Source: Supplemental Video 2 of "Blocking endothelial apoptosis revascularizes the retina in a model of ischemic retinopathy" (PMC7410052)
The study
The authors use mouse oxygen-induced retinopathy, in which pups are kept in high oxygen (about 74%) from postnatal day 7 and then returned to room air, which makes the retina relatively hypoxic. They test what endothelial cell apoptosis does in this model, using mice lacking BAK in all tissues and BAX in endothelial cells, which blocks the BCL2-regulated apoptosis pathway.

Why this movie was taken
It follows endothelial cells live in a retina from a Bak-/- Bax iEC/iEC mTmG pup (tamoxifen-inducible, endothelial Cre). The Cre-activated reporter is a membrane-targeted EGFP; signal appears dark on a light background. The pup had 48 h of high oxygen, then 12 h of room air; the retina was then explanted, flat-mounted and imaged by confocal microscopy (10x objective) every 30 min for 5 h. Single panel, no printed clock or scale bar. Black and red arrows in the first frame are the authors' marks for sites to watch.

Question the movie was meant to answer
How do the labelled endothelial cells behave over these hours, in shape, position and contact with their neighbours?

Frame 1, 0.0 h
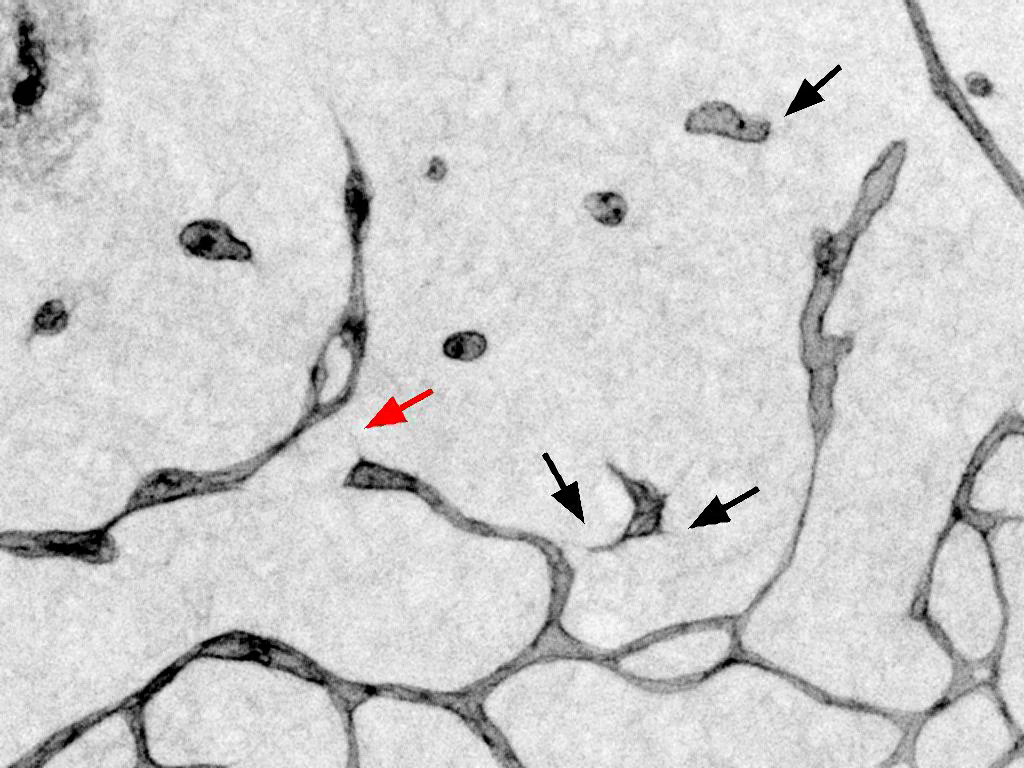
The system is the mouse retina's capillary network, a mesh of endothelial cells joined into tubes. Growth of this plexus normally depends on VEGF from the surrounding retinal tissue. High oxygen is known to suppress VEGF, so immature capillaries retract and many of their endothelial cells die by apoptosis. Without BAK, and with BAX deleted from the endothelium, these cells should be unable to permeabilise their mitochondria and die by that route. Twelve hours back in room air has probably made the poorly perfused tissue hypoxic and raised VEGF again. The movie asks what the spared cells then do.

At the start, the membrane-EGFP shows a partly dismantled bed. A connected plexus with closed loops persists along one side, while beyond it lie only truncated branches and scattered cells. Some isolated cells are compact and rounded, with smooth outlines rather than obvious fragmentation, consistent with survival in detachment, though one frame cannot prove viability. Others look more active: the cell between the two lower black arrows extends pointed processes, and the branch above the small loop carries a long, tapering filament at its free end. At the red arrow, a blunt-ended branch stops short of a neighbouring strand, leaving a gap, although hair-thin processes, barely above the noise, already leave its corners. Some protrusive activity is therefore under way, but whether these ends are on balance retracting or sprouting cannot yet be told.

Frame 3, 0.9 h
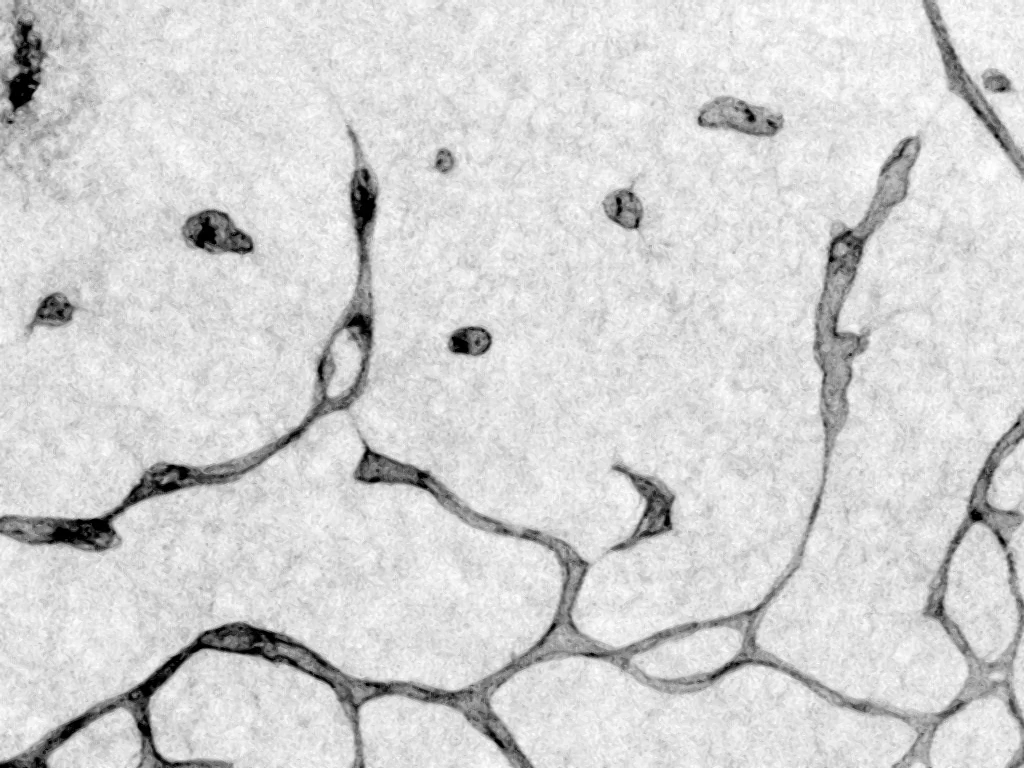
The surviving endothelial cells are now reaching for each other, which favours sprouting over retraction at these ends. At the red-arrow site, the blunt branch tip has drawn into a point, and a fine process spans the gap to the strand beside the small loop. The spiky isolated cell's lower process now meets, or nearly meets, the adjacent plexus branch, which has formed a pointed corner toward it. The long truncated branch shows hair-thin extensions from its side bud and, very faintly, from its tip toward the vessel ahead, though lower noise in this frame may make such processes easier to see.

Actin-driven filopodia, probably stimulated by renewed VEGF, would explain this speed: the opening image is held for two frames, so this first step covers only about half an hour. These are slender first contacts; neither junctions nor a shared lumen can be inferred from membrane EGFP. Most detached cells persist without fragmenting; the one at the upper black arrow smooths its outline, so it is still remodelling, but has not clearly migrated beyond the field's overall drift.

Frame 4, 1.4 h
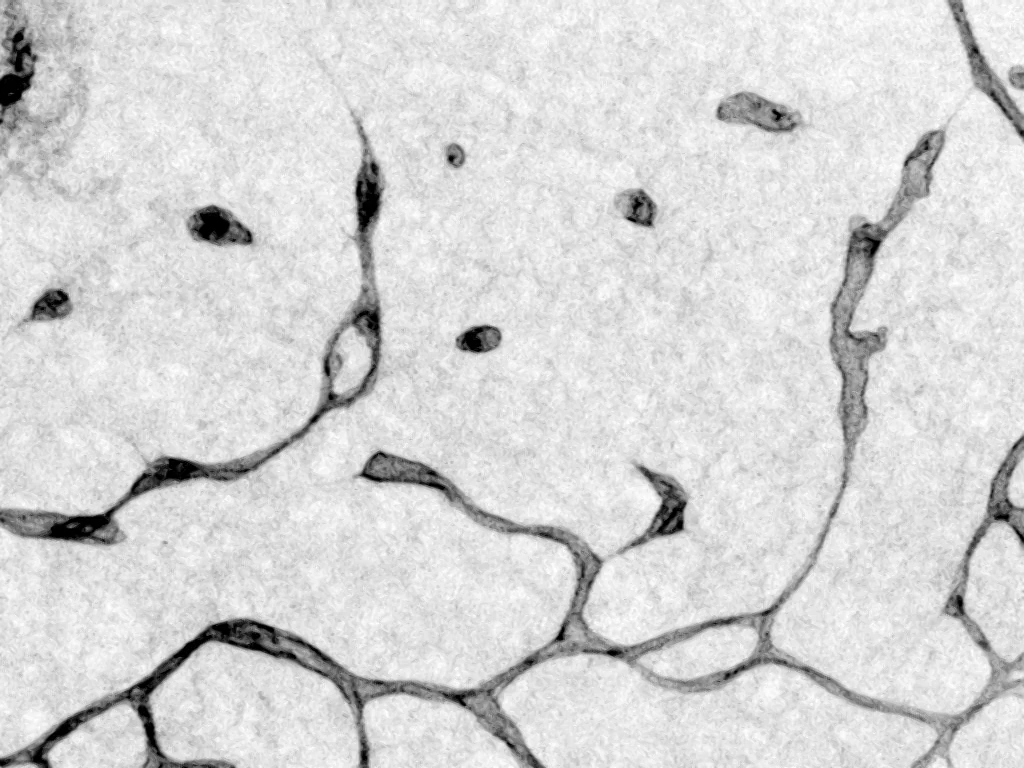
The endothelial cells are testing contacts, keeping some and dropping others. At the red-arrow site, the process that spanned the gap at 0.9 h is no longer visible, so that contact was transient, and the blunt tip now sends a faint process sideways, away from the small loop. The side bud on the long truncated branch has also lost its hair-thin extension, while that branch's tip now projects a fine filament that just reaches a corner on the vessel ahead.

The spiky cell instead consolidates its link: its lower process now runs continuously into the pointed corner of the plexus, as if the detached cell is being reincorporated. Most filopodia are probably short-lived, and those that engage a partner can be stabilised by adhesion; in zebrafish, VE-cadherin and Esama are essential for endothelial cells to recognise and contact each other during anastomosis [PMC6242933]. That may explain the difference here, though membrane EGFP cannot show junctions. The other isolated cells persist without fragmenting, as expected with mitochondrial apoptosis blocked.

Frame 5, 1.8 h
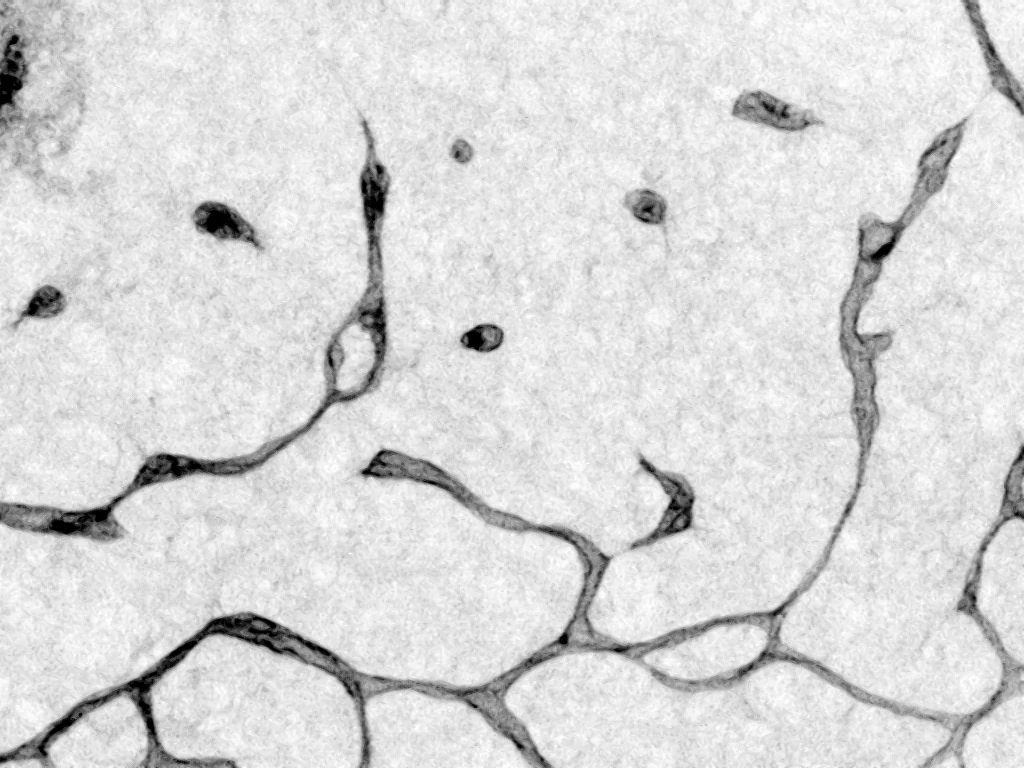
The surviving endothelial cells keep exploring, and the detached ones now join in more visibly. The compact cell beyond the spiky one has rounded up yet puts out a hair-thin filament toward the plexus, while two other isolated cells have drawn one end into a sharper process. Such protrusion needs a working cytoskeleton and energy supply, so it is better evidence of viability than lack of fragmentation alone.

The long truncated branch is stretching toward the vessel ahead: its blunt end has tapered to a point and moved slightly beyond the field's drift, and the segment behind it has slimmed. A pale thread still seems to run from the tip to the vessel's corner across a shorter gap, which suggests that the cell body is following its filament, though the thread is at the limit of detection. At the branch's bend, membrane is redistributed into a dense patch beside a paler bulge, perhaps cells shifting over one another.

Contacts remain provisional. The spiky cell's link to the plexus corner has thinned to a faint thread but is not clearly broken. The red-arrow gap remains open.

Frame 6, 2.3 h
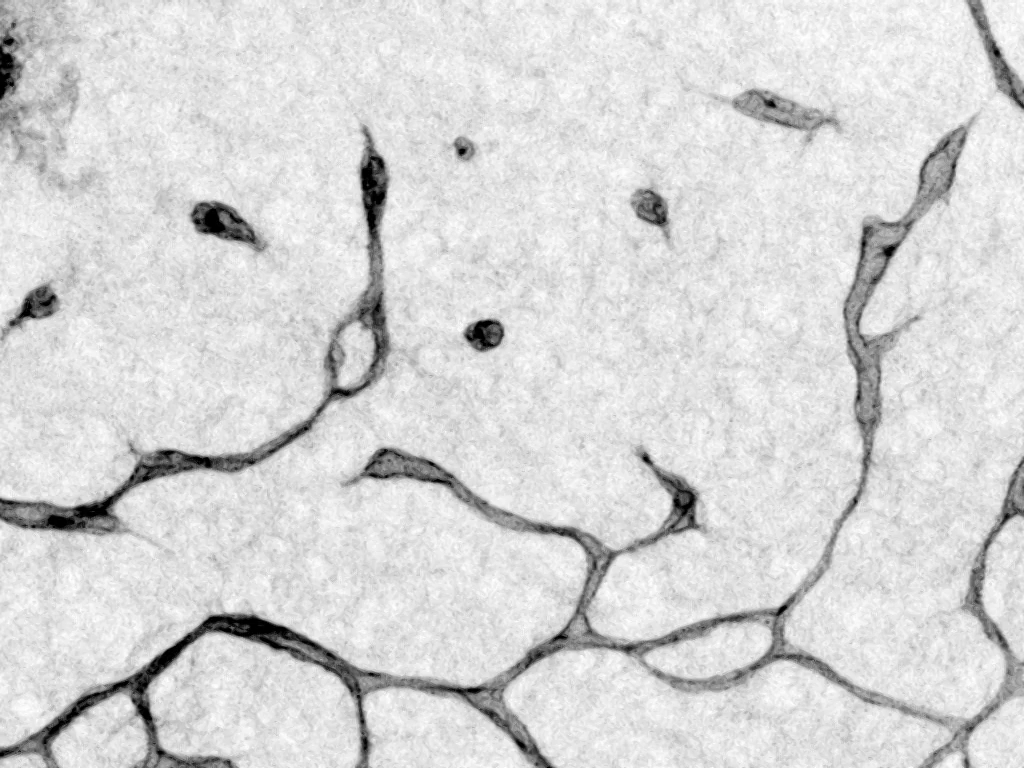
The endothelial cells are now sprouting from several sites at once, and one detached cell is rejoining the plexus more convincingly. The spiky cell's lower process, only a faint thread at 1.8 h, is now thicker and merges with the drawn-out plexus corner. This looks like a thin tether persisting and being reinforced by flowing membrane and cytoplasm, though whether a junction has formed is unknown.

New protrusions arise along vessel flanks as well as at tips: the long branch's side bud has grown a thin, forked extension, and the stub on the opposite vessel has sent a long filament into avascular space. The long branch's tip, by contrast, appears to have lost its contact: its process now stops short of the vessel ahead. At this branch's bend, the bulge has merged into a smoother outline, while its tip cell has broadened, consistent with cells rearranging along the branch. The elongated isolated cell probes from both ends, and the compact cell beyond the spiky one has gathered its filament into a tapered process, so both remain motile.

The red-arrow tip extends its process away from the small loop, leaving that gap unbridged.

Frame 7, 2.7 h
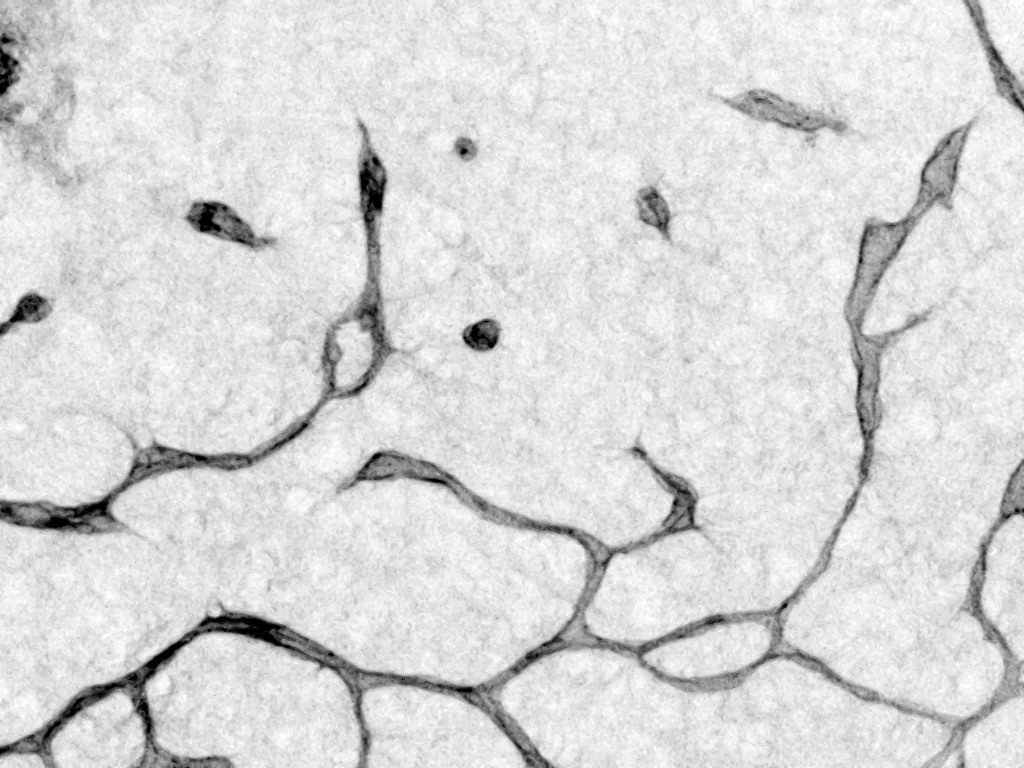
The endothelial cells are extending their side sprouts further. The small loop, which had only a faint filament on its flank at 2.3 h, has drawn its outer wall into a point with fine filaments on the side facing the nearby round cell, though none clearly reaches it. The strand leading to that loop has lengthened its side filaments. Renewed VEGF could prompt such filopodia, but its level is not shown here.

The detached cells show the same competence. The compact cell beyond the spiky one has become angular and sends processes from both ends, the teardrop cell has lengthened its tail, and the cell near the field's edge has shifted toward its thickened process, which suggests migration. Two small round cells remain compact, so their viability is less certain.

The spiky cell's link has now stayed continuous and thick for a second frame, supporting stable attachment, while fine filaments spread from the cell's free lower corner, on the side away from that link. The red-arrow tip cell has moved its body into its process, away from the loop, so simple gap closure looks less likely.

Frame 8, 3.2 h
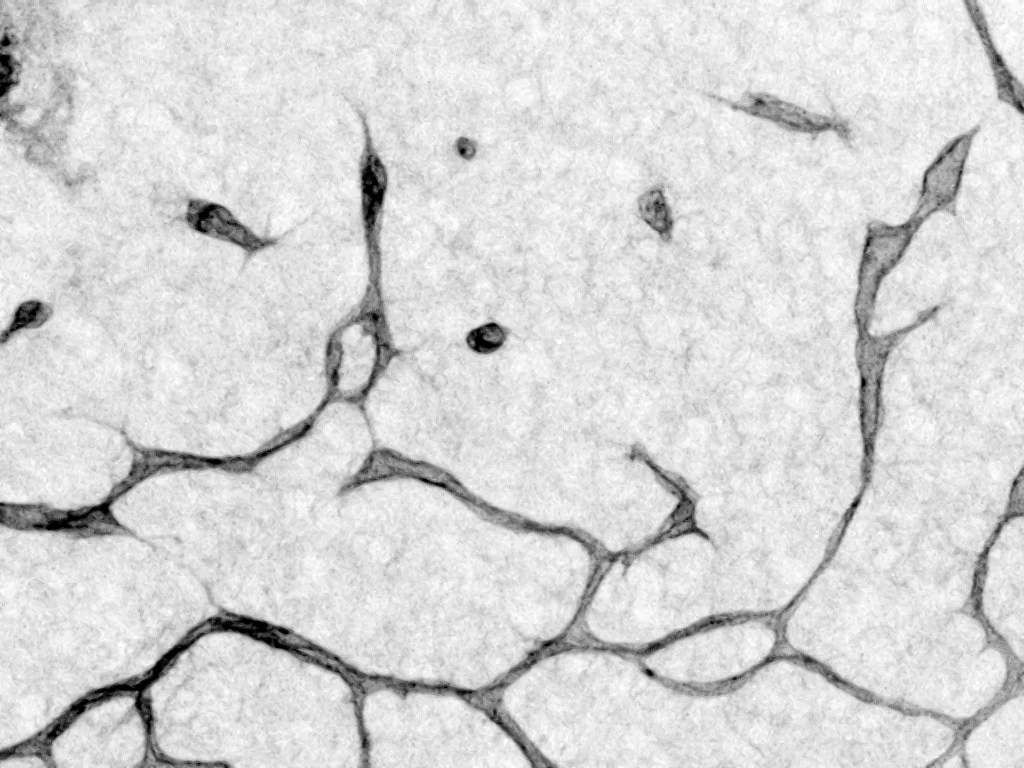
The endothelial cells have bridged the red-arrow gap again: a fine, continuous process now joins the base of the small loop to the upper side of the blunt branch's tip cell. It formed within one interval, and the loop's base is drawn into a corner where it attaches, so the loop may have reached out, though its origin was not captured. I doubted closure too early at 2.7 h. The tip cell keeps its sideways process, so it is probing in two directions. The 0.9 h bridge was lost, so this one may also fail without adhesion.

Nearby, two vessels extend filaments toward each other across avascular tissue, from the strand's lower corner and the opposite plexus bend, without clearly meeting. Shared guidance cues could align them, but chance is possible.

The teardrop cell's tail now branches into several filaments, while the compact cell has withdrawn its processes. The spiky cell's link persists, strengthening the case for its reincorporation.

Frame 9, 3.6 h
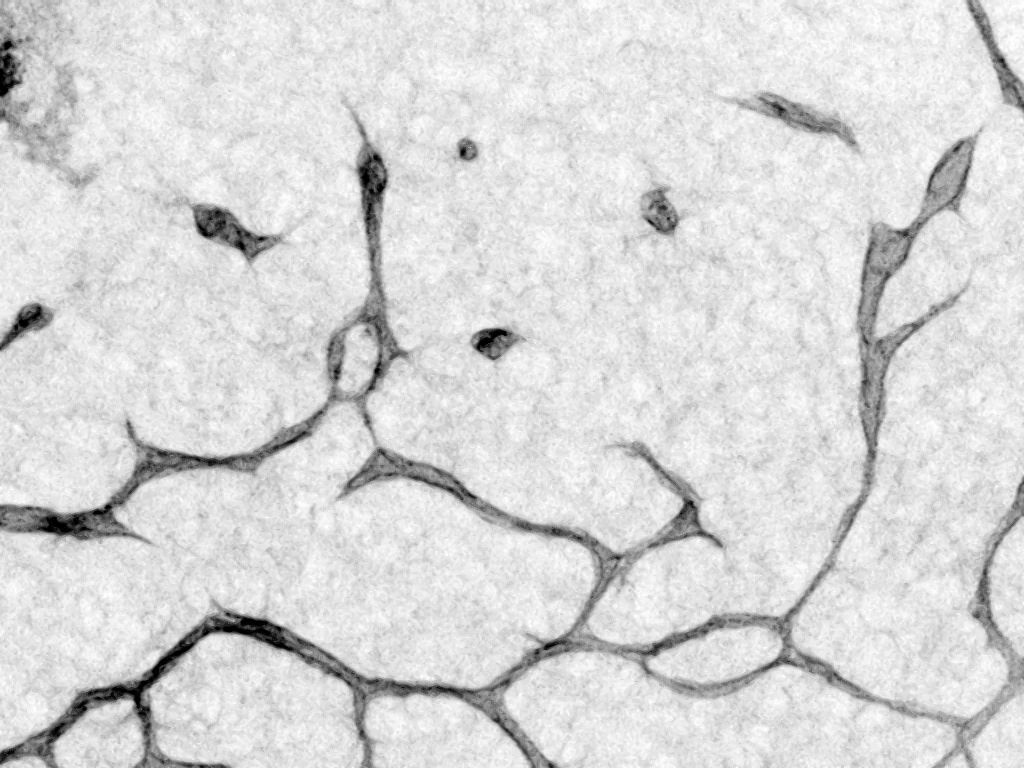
The endothelial cells are now reinforcing the red-arrow bridge, the step at which the 0.9 h contact failed. The process from the loop's base has thickened and straightened, and the tip cell's upper edge is drawn into a peak where they meet. That suggests the contact bears tension, probably through adhesion and actomyosin pull, though junctions and a lumen remain unseen. The tip cell still keeps its sideways process.

Elsewhere, protrusions are being sorted. The strand has swapped its long side filaments for one short, stout process, and the two filaments aimed at each other across avascular tissue have separated: the strand's corner keeps a thicker spike, while the plexus bend has lost most of its own. The long branch's side bud keeps lengthening.

The round cell beside the loop has become pointed, on the side away from the loop. That strengthens the case that it is alive, which I doubted at 2.7 h, but argues against its simply heading for the loop. The teardrop cell's branched tail has filled into a broader fork.

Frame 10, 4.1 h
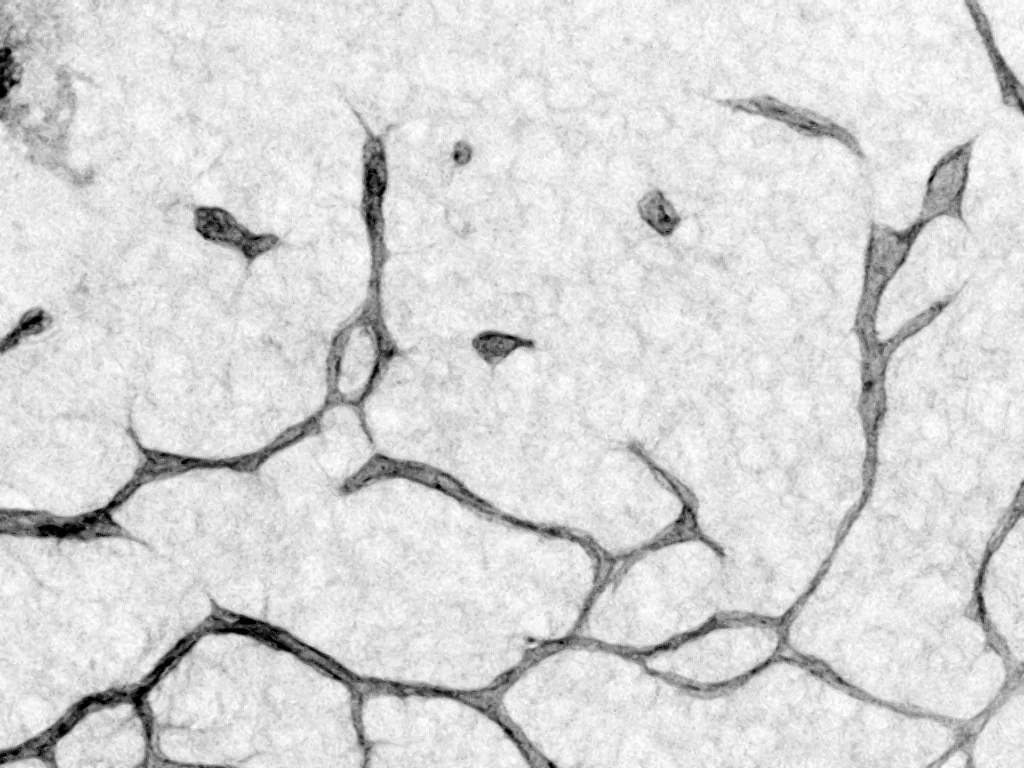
The endothelial cells keep the red-arrow bridge, but it thins at its far end. The process from the loop's base is still solid for most of its length and then pales to a fine thread just before the tip cell, whose upper peak has flattened, as if pull on it has eased. The dense part stays rooted at the loop, so the loop may have supplied most of this process, though it could also reflect membrane shifting along an existing bridge. The tip cell's sideways process has blunted, suggesting its leading edge is partly retracting, yet it still sends a faint filament back toward the strand below the loop.

A detached cell makes a new reach: the elongated cell has bent one tapered end toward the long branch, and a very faint thread now runs from that end to the branch's bend.

Other cells keep trading protrusions. The plexus bend has rebuilt its spike while the strand corner facing it has thinned its own. The branch above the loop has slimmed its bulging end and now carries two divergent filaments at its tip. The round cell beside the loop lengthens its process, still pointing away from the loop. The teardrop cell keeps its fork but shortens one filament while lengthening the other. The spiky cell's link holds.

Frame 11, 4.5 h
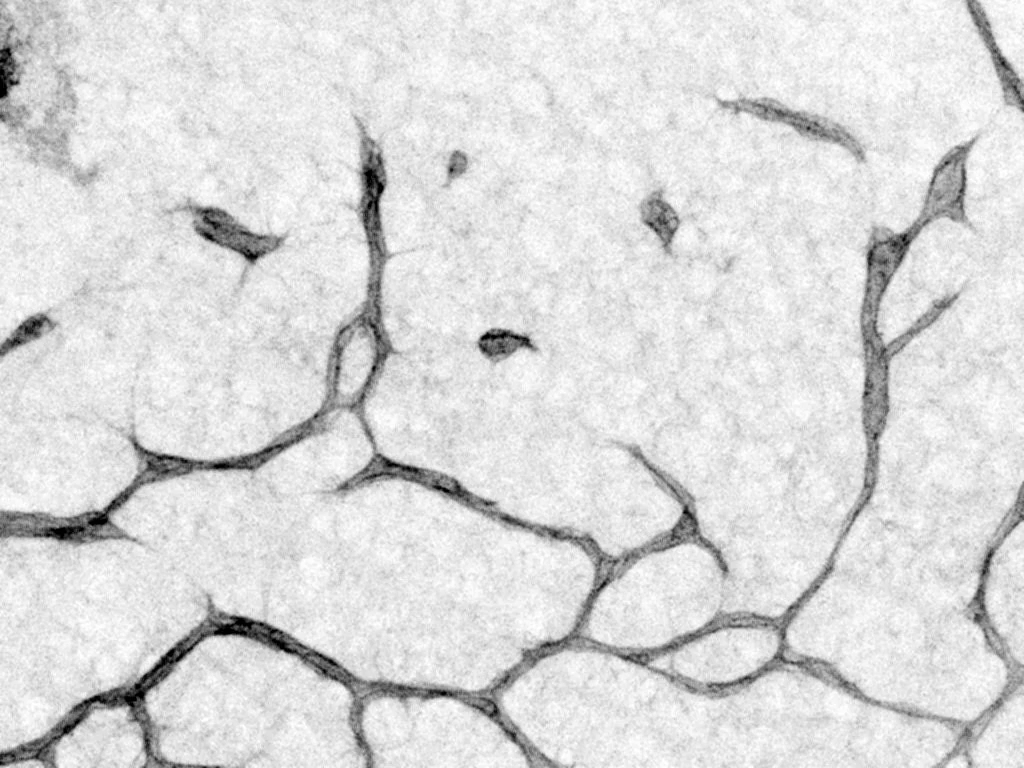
The endothelial cells are reinforcing the red-arrow bridge again. The process from the loop's base now runs as an even strand into the tip cell, with the pale end seen at 4.1 h filled in, and draws the tip cell's edge back into a peak. Membrane flow along the persisting thread and adhesion at its end would explain this. Unlike the 0.9 h bridge, this one has been present in every frame since 3.2 h, but a junction or lumen remains unproven. The tip cell still explores, sharpening its blunted sideways process into a fine filament.

The spiky cell keeps its link while its second process, from the opposite corner, lengthens toward the neighbouring plexus loop; a faint thread already runs from the process's tip to that vessel, so contact may just be starting. The elongated cell's thread to the long branch's bend can no longer be followed, so that contact was provisional, although its end still points there.

Detached cells remain active: the teardrop cell has drawn its rear into a filament while keeping its forked front, and the compact cell has sprouted a pointed process. The smallest round cell now has a short tail, easing my doubt about its viability.

